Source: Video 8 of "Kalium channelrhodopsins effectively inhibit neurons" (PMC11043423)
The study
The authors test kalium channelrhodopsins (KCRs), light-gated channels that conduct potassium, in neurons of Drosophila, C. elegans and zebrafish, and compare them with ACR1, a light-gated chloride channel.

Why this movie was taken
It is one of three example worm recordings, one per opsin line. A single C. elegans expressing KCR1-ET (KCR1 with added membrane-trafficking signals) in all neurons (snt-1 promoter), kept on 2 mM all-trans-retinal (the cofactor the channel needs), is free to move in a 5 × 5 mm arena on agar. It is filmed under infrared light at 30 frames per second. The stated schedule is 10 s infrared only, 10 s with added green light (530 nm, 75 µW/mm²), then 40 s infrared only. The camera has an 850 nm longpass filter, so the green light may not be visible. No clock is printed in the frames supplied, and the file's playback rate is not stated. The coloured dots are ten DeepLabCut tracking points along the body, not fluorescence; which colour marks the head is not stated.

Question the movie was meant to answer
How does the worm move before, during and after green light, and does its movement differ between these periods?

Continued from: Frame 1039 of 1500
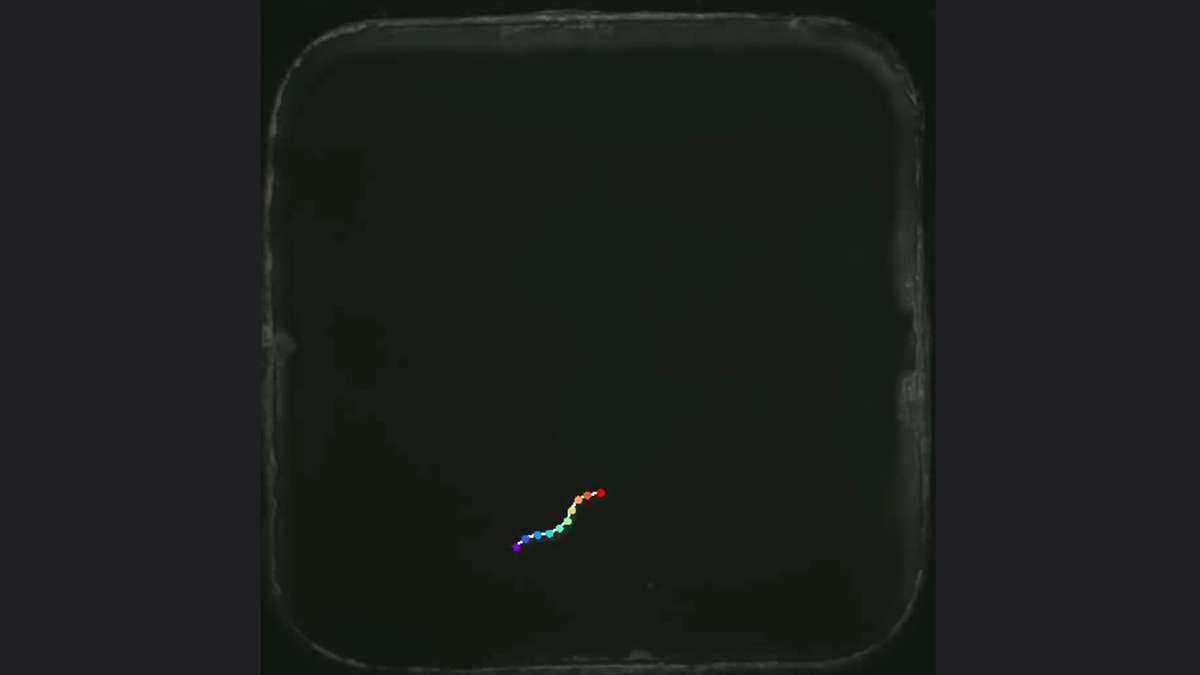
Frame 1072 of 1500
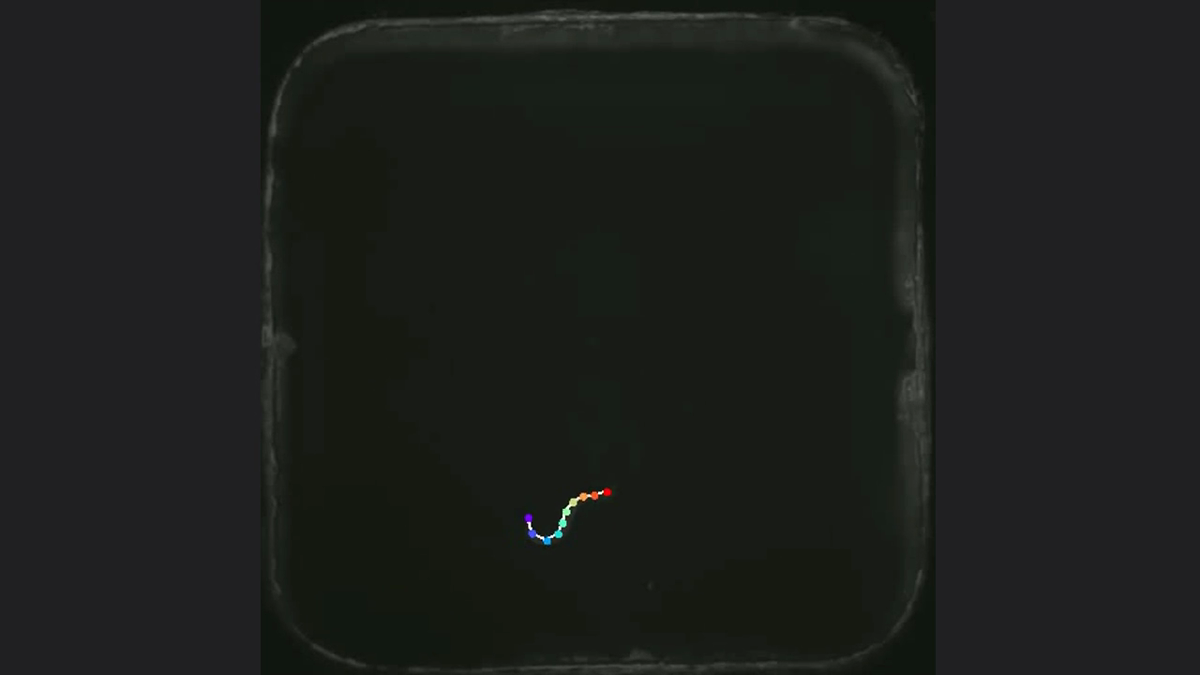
The worm ends its backward run and begins a sharp head bend, probably the start of a reorienting turn. It still slides about 6% of its length tail-first during the first 0.4 s, then the tail half barely moves while the presumed head curls by more than 100°, bringing the two ends about a sixth closer together. The mid-body bend also shifts about two points headward and sharpens, more than so little travel would carry it, so muscle on its inner side is probably contracting actively.

In other work, reversals often end with AVA activity falling while SMD and RIV head motor neurons drive a deep, usually ventral, bend. Which side is ventral is not visible here, and the head has not touched the body, so a full omega turn is unproven. A flexible, active end after backing strengthens the head assignment. About 23 s after light-off, the circuit probably again coordinates complex steering, with little sign of lingering KCR1-ET silencing.

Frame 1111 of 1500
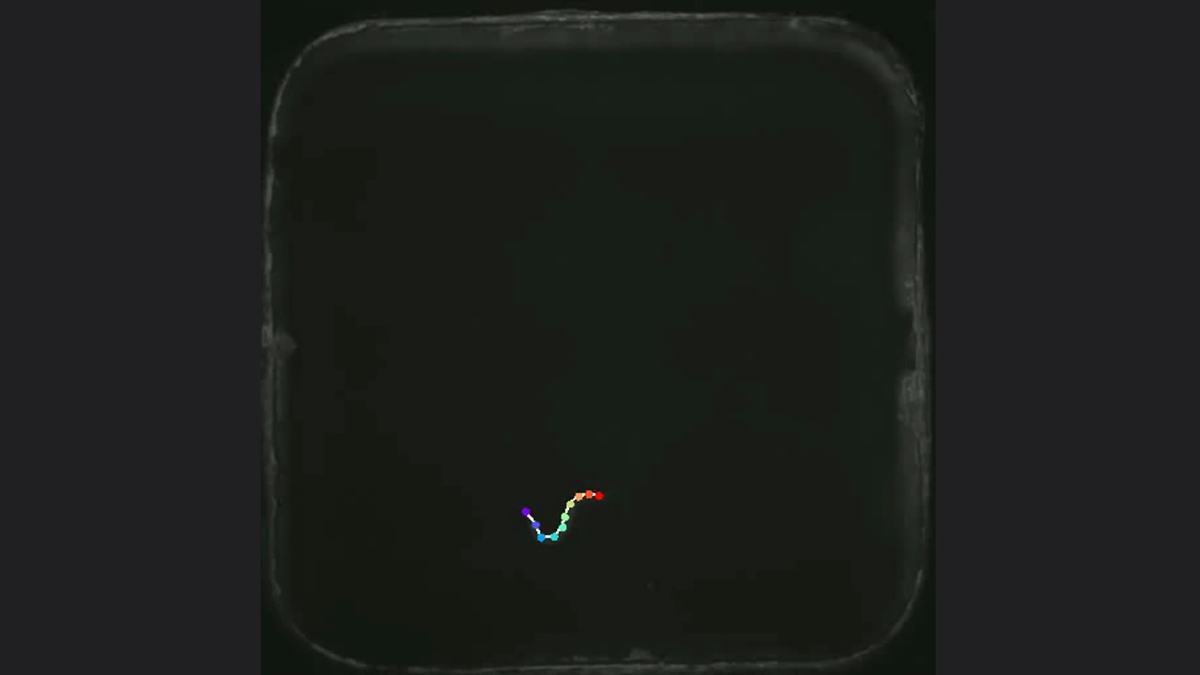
The motor circuit has switched back to forward crawling, turning the sharp head bend into the first bend of a new wave instead of deepening it. Over about 1.5 s the tail and mid-body follow the presumed head by roughly 5–7% of body length. The deep bend stays almost in place on the agar as the body slides through it, moving about half a tracked point tailward. Meanwhile the tip advances, then swings outward as its hook opens, so muscle on the opposite side of the head is probably now contracting.

In other work, AVB interneurons and B-type motor neurons carry forward waves, so this drive has probably replaced the reversal pathway. The opening hook makes a full omega turn, which I left open, unlikely here; the worm may still leave on a new heading. Travel remains slower than baseline, though so short a restart says little about lasting KCR1-ET effects about 24 s after light-off.

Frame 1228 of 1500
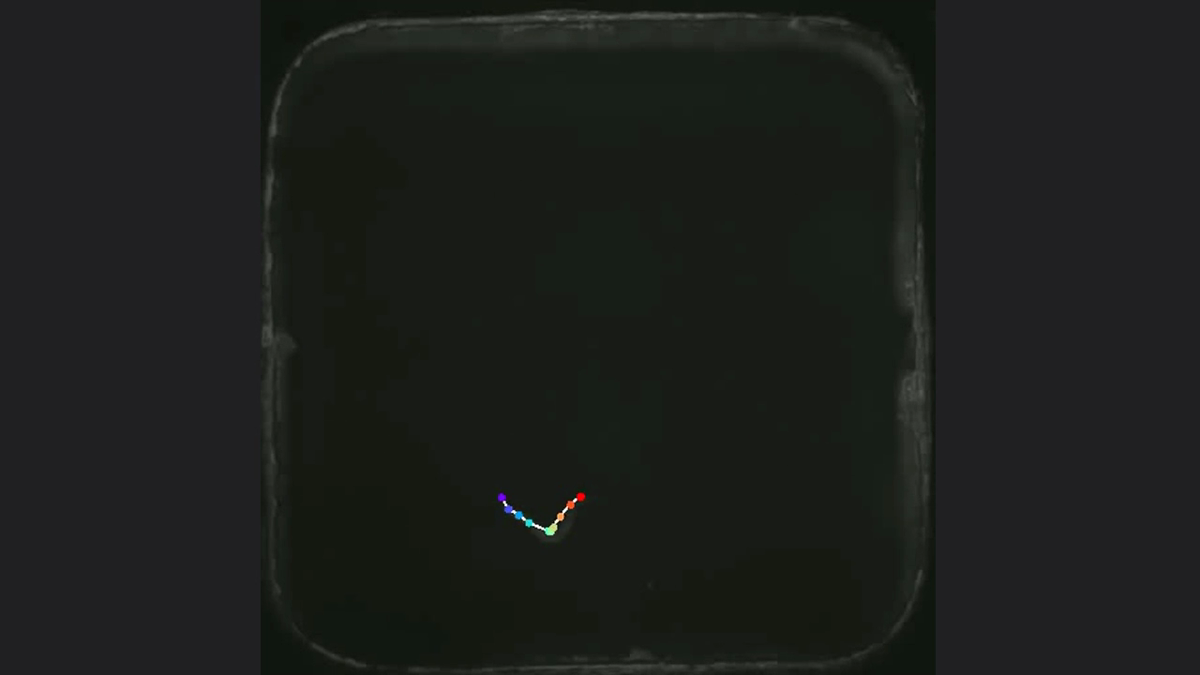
The motor circuit sustains its forward wave, but the presumed head sweeps more often than the body passes on bends. For the first 2.3 s or so the tail hardly moves while the head tip swings outward and back into its curve; then, as it swings again, the tail follows by about 15% of body length. The deep bend stays nearly fixed on the agar and shifts about two points tailward, reaching mid-body, while the bend nearest the tail flattens as that wave runs out.

The tip cycles roughly every 2.3 s. In other work, fast head casts driven partly by SMD neurons are nested within slower body undulations, so only some head bends probably recruit the ventral-cord motor neurons. The front half therefore stays fairly straight behind the sweeping tip.

Travel in the later half reaches roughly 60% of baseline pace. About 29 s after light-off, this stop-and-go crawling probably reflects variable premotor drive rather than lingering KCR1-ET current, though one worm cannot exclude slow recovery.

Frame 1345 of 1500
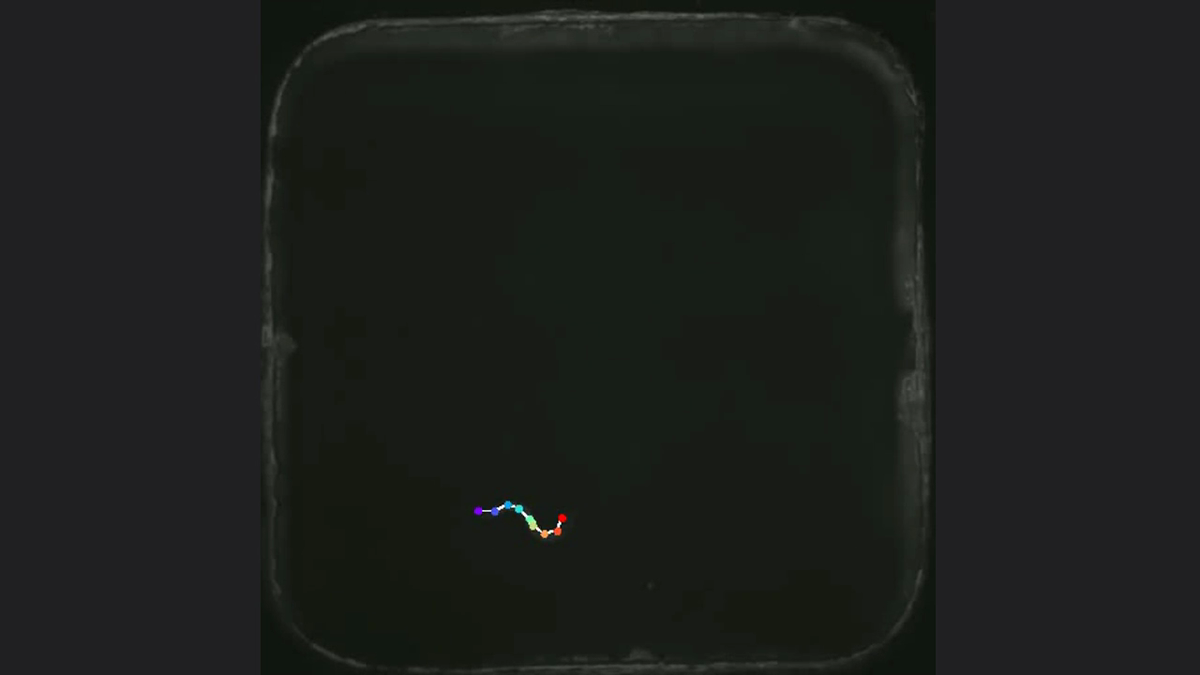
The motor circuit is again passing alternating bends along the whole body, and forward crawling recovers to about its pre-light pace. For about 1.6 s the presumed head curls further into its existing bend while the tail moves only about 5% of body length. The head then swings across to the opposite side, and this time the sweep becomes a body bend. The new bend passes from near the tip to about the third tracked point while the older one moves from mid-body to near the tail, both nearly fixed on the agar. In the last 2.3 s the worm advances by about a fifth of its length.

The tracker briefly exchanges the two ends, but posture stays continuous, so this is not a reversal.

Head motor neurons and forward premotor drive are probably coupled more strongly now than during the recent stop-and-go crawling. Near-baseline travel about 34 s after light-off argues against lasting impairment by KCR1-ET, but its timing may reflect spontaneous changes in behaviour.

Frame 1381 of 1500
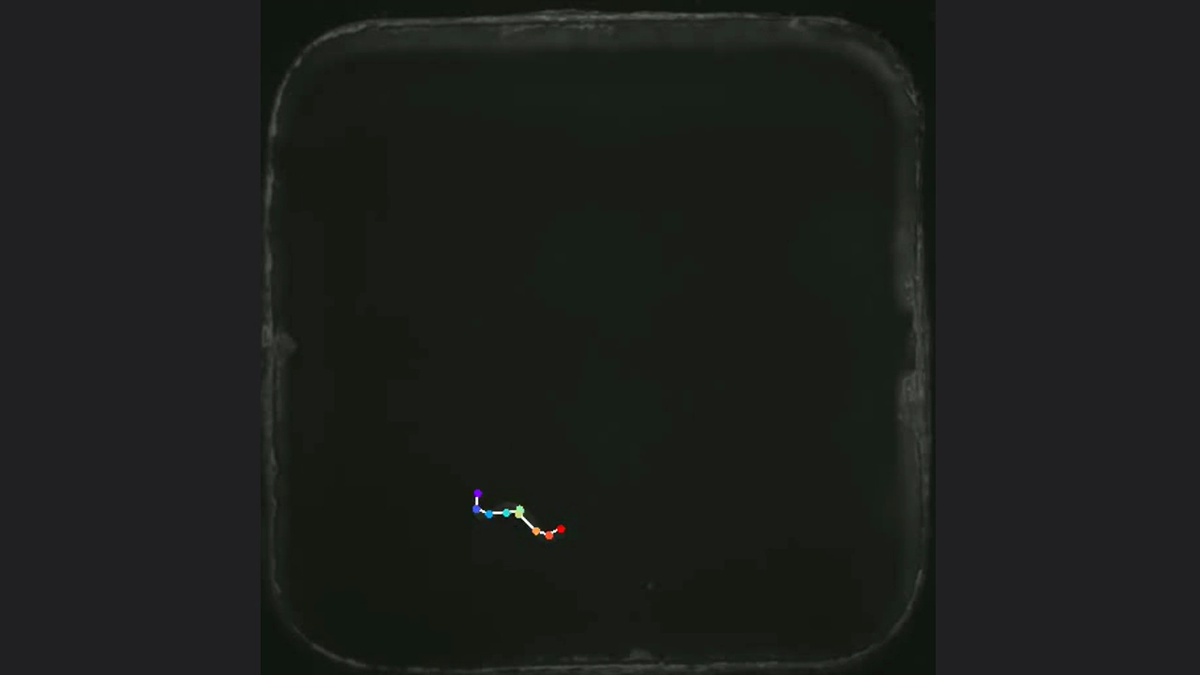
The motor circuit keeps the forward wave running while the presumed head starts the next bend, on the opposite side from the last. The bend that lay at about the third tracked point shifts to around the fifth. The older one moves from third to second from the tail, staying almost fixed on the agar as the tail follows its track by about a tenth of body length.

The head tip barely advances but swings to roughly a right angle, probably because head motor neurons now contract muscle on the other side. Ventral-cord motor neurons probably carry the previous bend rearward meanwhile. This alternation resembles an ordinary forward cycle, though so sharp a bend could also begin steering. The tracker repeatedly exchanges the ends and places the tip differently, so the sweep's exact timing is uncertain.

Over about 1.4 s, travel is somewhat below baseline pace. Continued propagation about 35 s after light-off still argues against strong lingering KCR1-ET silencing.

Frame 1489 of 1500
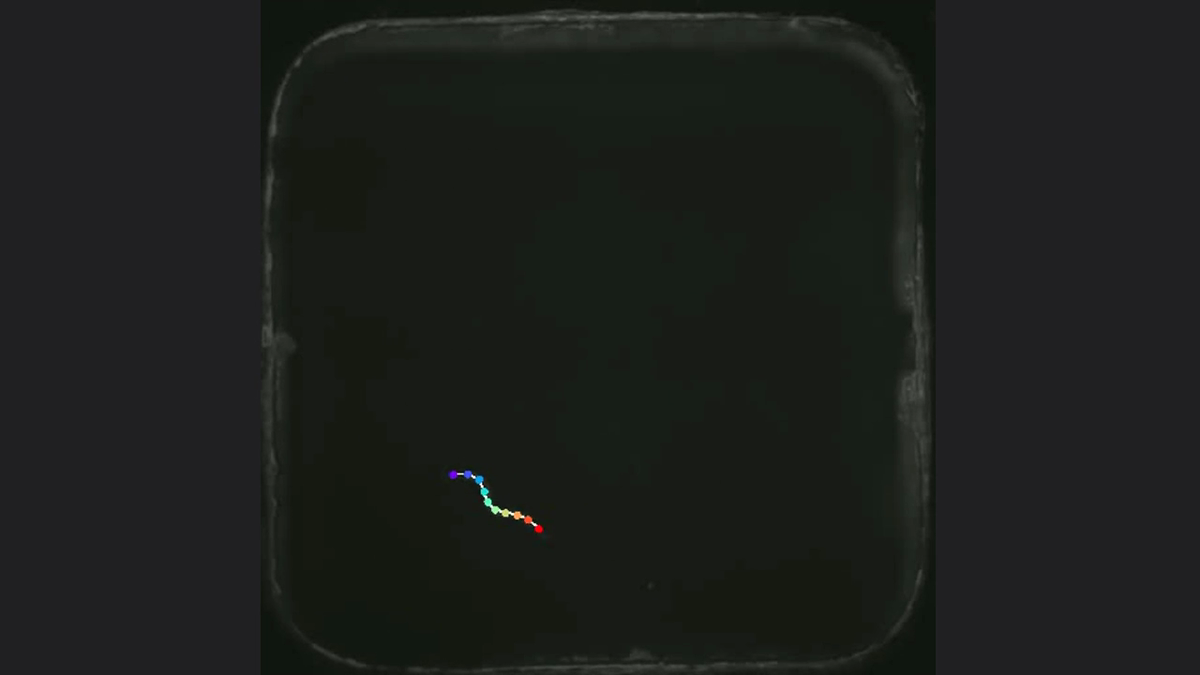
The motor circuit turns the sharp head bend into an ordinary forward wave, so it did not begin the sustained turn I left open. For about 1.5 s the tail barely follows. The presumed head then swings to the opposite side, and the body slides about 15% of its length. The sharp bend moves to mid-body while staying nearly fixed on the agar, a new opposite bend settles near the third point, and the oldest bend runs out at the tail. The counter-bend restores roughly the earlier heading, probably through alternating head motor output carried rearward by B-type motor neurons.

Travel briefly nears baseline pace, then falls below half of it, resembling earlier stop-and-go crawling.

Almost 40 s after light-off, the worm thus still generates and propagates waves. Across the recording, loss and early return of head sweeps most strongly suggest reversible KCR1-ET silencing; the pre-light pause makes travel weaker evidence, and one worm without a control cannot settle it.

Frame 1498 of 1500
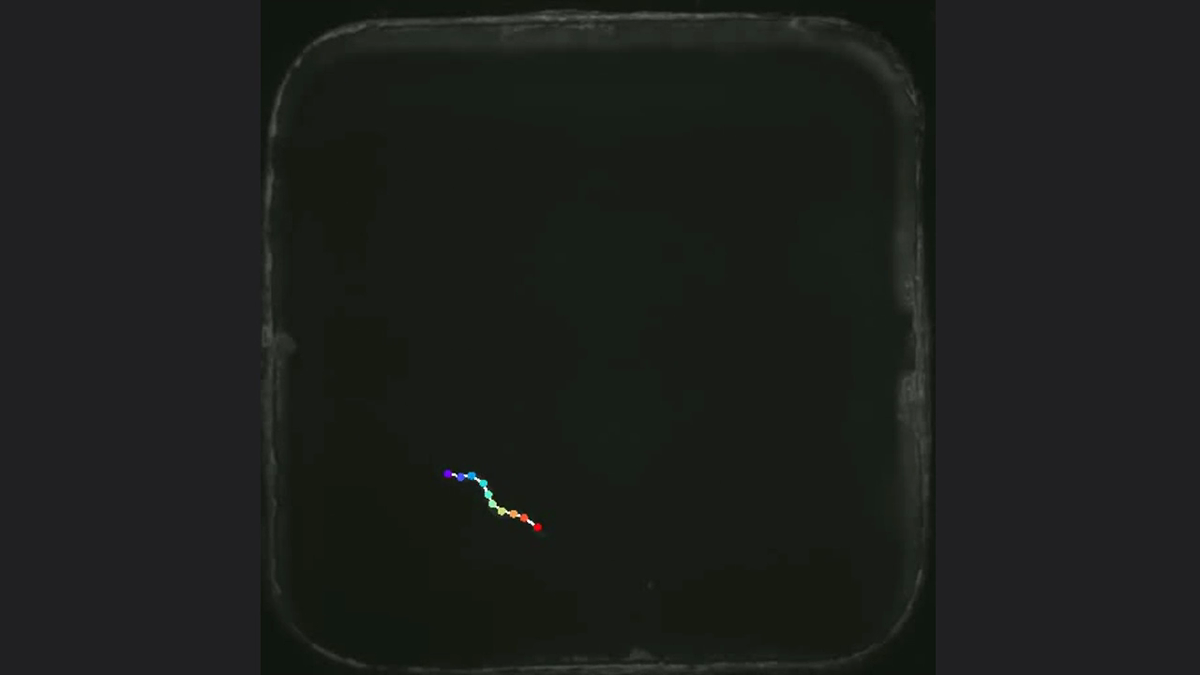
The motor circuit still drives the forward wave as the recording ends. In about 0.4 s the presumed head advances by some 4% of body length, with most of the body sliding a similar distance along its track and the tail lagging. The bend near the third point stays almost fixed on the agar and shifts slightly tailward relative to the body. B-type motor neurons therefore probably continue to carry the earlier head bend rearward.

The head tip tilts very slightly the other way. This could be the start of another head bend, but it is too small to separate from tracking error. Travel may be back near baseline pace after the recent slowing, though the displacement is only just above jitter.

Almost 40 s after light-off, this adds no new behaviour. It simply extends the recovered crawling, which remains compatible with reversible KCR1-ET silencing but cannot show how much of the earlier delay reflected the opsin rather than spontaneous changes in behaviour.

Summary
The worm crawls when head motor neurons start bends and ventral-cord motor neurons pass them along body-wall muscle. In green light, KCR1-ET should let potassium leave neurons, lowering transmitter release. The "Light On" label gives light from about 10 to 20 s, if the file plays at 25 frames per second.

The worm crawled forward for about 5 s, then nearly stopped travelling from about 7 s while its head end kept sweeping. Within about 1.3 s of light onset it straightened slightly, then showed no sweeps or waves in the sampled views until light-off, probably because its motor circuit was silenced. Head sweeps returned at about 21–23 s, and slow forward travel at 31–34 s. A reversal from about 38 to 42 s led into a sharp head bend, and forward crawling resumed by about 44 s. It was stop-and-go at first, reached near-baseline pace at about 54 s, then varied until 60 s. The head assignment is inferred from behaviour.

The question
The movie answers this partly. Before light the worm crawls (frames 1–130), then pauses with active head sweeps (frames 170–250). During light it becomes still, including its head (frames 442–499). Afterwards sweeps return first (by 691), then forward travel (880), reversal (1039) and near-baseline crawling (1345).

Movement therefore differs between periods. The loss and early return of head sweeps fit reversible KCR1-ET silencing. Loss of travel is weaker evidence because it began before the light. One worm, without a retinal-free or opsin-free control, cannot establish the cause or typical recovery time.

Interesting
First, head sweeps returned roughly 8–10 s before clear travel. Head circuits may recover sooner than premotor drive to the ventral cord, but the earlier pause could explain the gap. Confidence is low to moderate. Calcium imaging of SMD, AVB and B-type neurons after light-off, in worms crawling at onset, would test it.

Second, the worm straightened slightly at light onset but kept shallow bends, and its tracked length rose only about 2%. Muscle may have lost cholinergic tone while the agar track held its posture. Confidence is low, because the length change is near tracking error. Muscle calcium imaging and precise length measurements, with and without retinal, would test it.

Third, a vigorous reversal began about 18 s after light-off, while forward travel was still slow. Backward drive may recover or become favoured separately, or the reversal was spontaneous, which I think likelier. Reversal timing across many worms and mock-light controls, with AVA imaging, would distinguish these.

